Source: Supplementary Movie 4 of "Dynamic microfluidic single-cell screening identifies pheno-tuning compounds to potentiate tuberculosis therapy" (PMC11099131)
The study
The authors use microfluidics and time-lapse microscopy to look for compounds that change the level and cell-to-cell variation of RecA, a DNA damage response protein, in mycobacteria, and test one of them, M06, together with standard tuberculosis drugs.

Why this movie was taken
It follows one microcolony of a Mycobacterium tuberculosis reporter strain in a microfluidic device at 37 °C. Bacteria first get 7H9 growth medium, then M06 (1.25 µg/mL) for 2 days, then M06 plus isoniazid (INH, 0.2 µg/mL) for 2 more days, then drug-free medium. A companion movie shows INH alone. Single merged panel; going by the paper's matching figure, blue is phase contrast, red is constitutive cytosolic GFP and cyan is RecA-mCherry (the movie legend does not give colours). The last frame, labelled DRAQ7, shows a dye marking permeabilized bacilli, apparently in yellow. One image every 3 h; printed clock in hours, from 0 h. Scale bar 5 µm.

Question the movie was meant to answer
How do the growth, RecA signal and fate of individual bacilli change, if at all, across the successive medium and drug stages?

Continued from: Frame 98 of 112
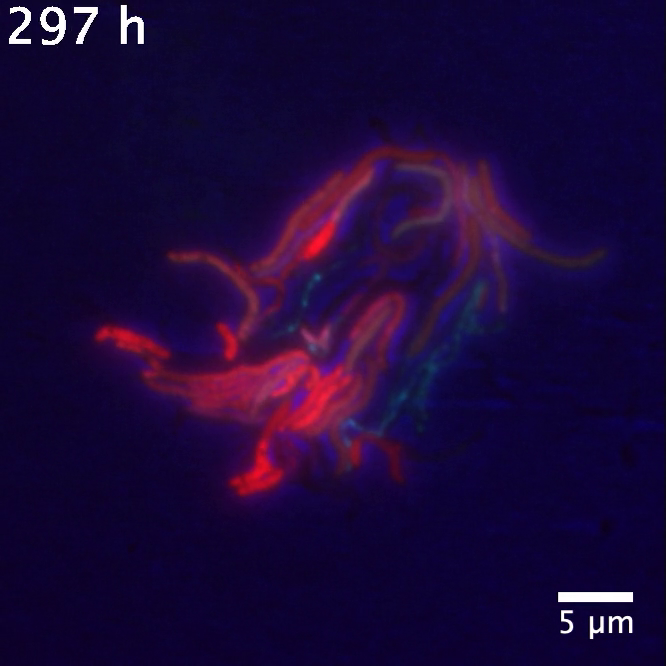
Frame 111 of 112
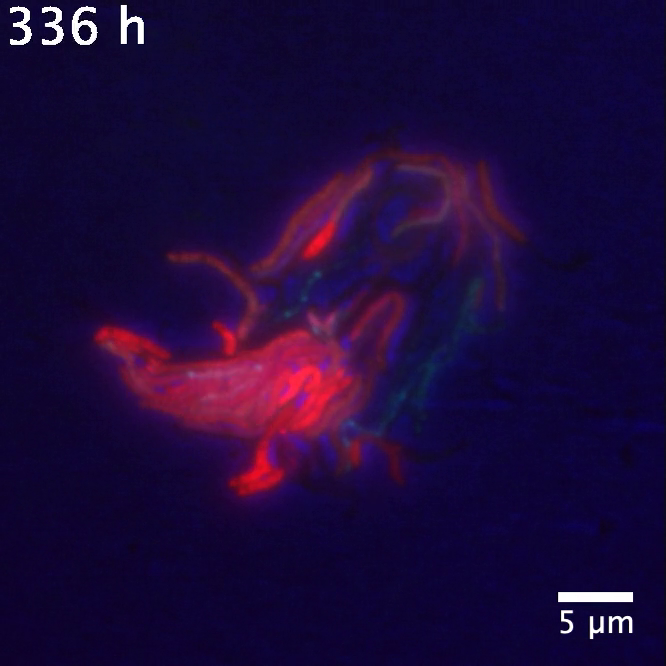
The left-arm lineage now grows openly while many neighbours keep dying. Its slender files thicken into a broad packed mass, roughly doubling in area over 39 h, close to the pace just before isoniazid, and push the small V-shaped pair above them outward by about 1 µm. The movie legend says a single bacillus regrew here, and the local, coherent mass fits that. That founder was persister-like, arrested for days but able to rebuild its wall; genetic resistance cannot be excluded, although in bulk cultures resistance mutations only partly explain regrowth after isoniazid (PMC11304720).

The regrowing cells have moderate, even GFP, while the brightest rods beside them, including the arched bacillus, stay fixed. Strong GFP may reflect accumulation without dilution rather than readiness to recover. RecA-mCherry returns in the growing mass, first as a small spot at 315 h, then along one file by 327 h and several by 336 h, perhaps as active replication meets damage. The number and positions change between frames, so it is probably pulsing in individual cells as it did in medium.

Elsewhere, the long right-hand outer rod and a left connecting file fade by 300 h, and the right inner file by 324 h. The outer rod leaves a phase-dark ghost, supporting lysis in place.

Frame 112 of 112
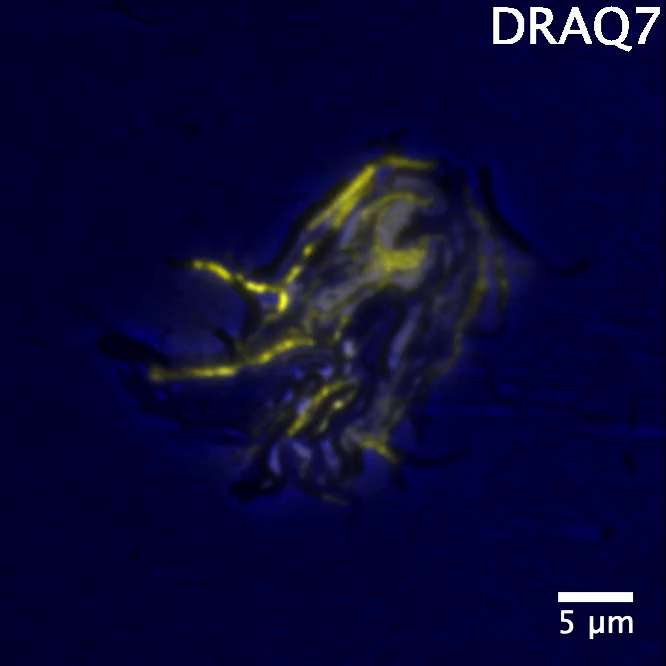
DRAQ7 now separates permeabilised bacilli from intact ones, and the regrowing lineage passes: its packed mass in the left arm excludes the dye almost entirely. DRAQ7 reaches DNA only through a compromised envelope, so this supports true recovery there.

A strongly stained file borders that mass along its upper side, close to where the GFP-rich file vanished between 264 and 267 h. It is probably that cell's ghost, which points to lysis in place. Diffuse dye fills the collapsed interior, probably marking exposed or spilled DNA. Older flank debris and phase-dark ghosts stain weakly or not at all, perhaps because their DNA has degraded, so lack of dye alone does not prove life.

Stain also overlaps some upper-left and top-hook files that held dim GFP at 336 h; they may be leaky, or ghosts may lie alongside. The shorter right-hand outer rod, which still held GFP at 336 h, and most of the protruding lower-left rods exclude DRAQ7, so several non-growers probably remain intact. This frame does not show GFP or RecA-mCherry.

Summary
This *M. tuberculosis* microcolony grows by polar elongation and clings together, while RecA-mCherry reports DNA-stress responses and GFP reports cells that still hold cytosol. In medium, the bacilli doubled about every 30 h and RecA rose in only a few, partly in brief pulses. After the M06 label appeared at 57 h, RecA spread through most of the colony from 60–66 h, unevenly. Growth continued at its earlier pace to about 81 h, then slowed to a doubling of roughly 45 h or longer before INH. After INH was added at 105 h, expansion nearly stopped by about 117–120 h, as expected if blocked mycolate synthesis stalls wall growth. RecA-bright flank cells lysed, losing GFP but leaving RecA puncta. Survivors stayed arrested, and their RecA fell from about 135 h, probably through turnover with reduced expression. After the drug label disappeared at 165 h, death continued, with bursts at 234–240 h and 264–267 h, and included RecA-poor, GFP-rich cells. One left-arm lineage was visibly regrowing by about 250 h, some 85 h after drug removal, and roughly doubled in area between 297 and 336 h, with RecA rising again in a few of its cells. At the end, DRAQ7 entered many collapsed or dim files but largely spared this lineage.

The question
The movie answers partly. It shows the sequence clearly: growth in medium (frames 1–15), broad RecA induction with continued but later slowing growth under M06 (frames 23–33), arrest and lysis under M06+INH (frames 36–49), then delayed death, falling RecA and rare regrowth without drug (frames 61–111), with permeability tested in frame 112. Individual fates clearly differ. The companion colony given INH alone helps: RecA was bright over at most about 5% of its area, against roughly three quarters here, and most of its cells stayed intact through the drug stage. This makes M06 the likely cause of the broad RecA rise and suggests, more weakly, that it speeds lysis. One colony per condition cannot prove either, and display scaling may differ between the movies. Both colonies were chosen because they regrew, so they do not show how often bacilli survive. Crowded, overlapping files also prevent complete lineage tracking. DRAQ7 exclusion shows an intact envelope, not viability, and ghosts without dye show that it misses some dead cells.

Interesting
First, the earliest large group to lyse under INH was RecA-bright (about 120 h; another file by 147 h), and in the INH-alone colony a small RecA-bright group was also lost, about 30 h into drug. Yet other RecA-bright cells survived and RecA-poor cells died later. DNA stress may speed early death without deciding final fate. Confidence is low to moderate; lineage tracking of pre-INH RecA against time to lysis, with *recA* mutants, would test it.

Second, many bacilli died days after the drug label disappeared, several within one 3 h interval, while a neighbour was already regrowing. Unrepaired walls or trapped INH–NAD adduct on InhA could cause this. Delayed death is fairly certain, its cause is not; fluorescent trehalose labelling of new mycolates and varied washout times would help.

Third, regrowing cells had moderate GFP, while brighter neighbours stayed arrested or died. GFP may accumulate when growth cannot dilute it, so brightness could mark deep arrest. Confidence is low, because the movie legend traces the regrowth to a single bacillus; an unstable GFP reporter across many colonies would test it, and retesting regrown cells with INH would separate persistence from resistance.

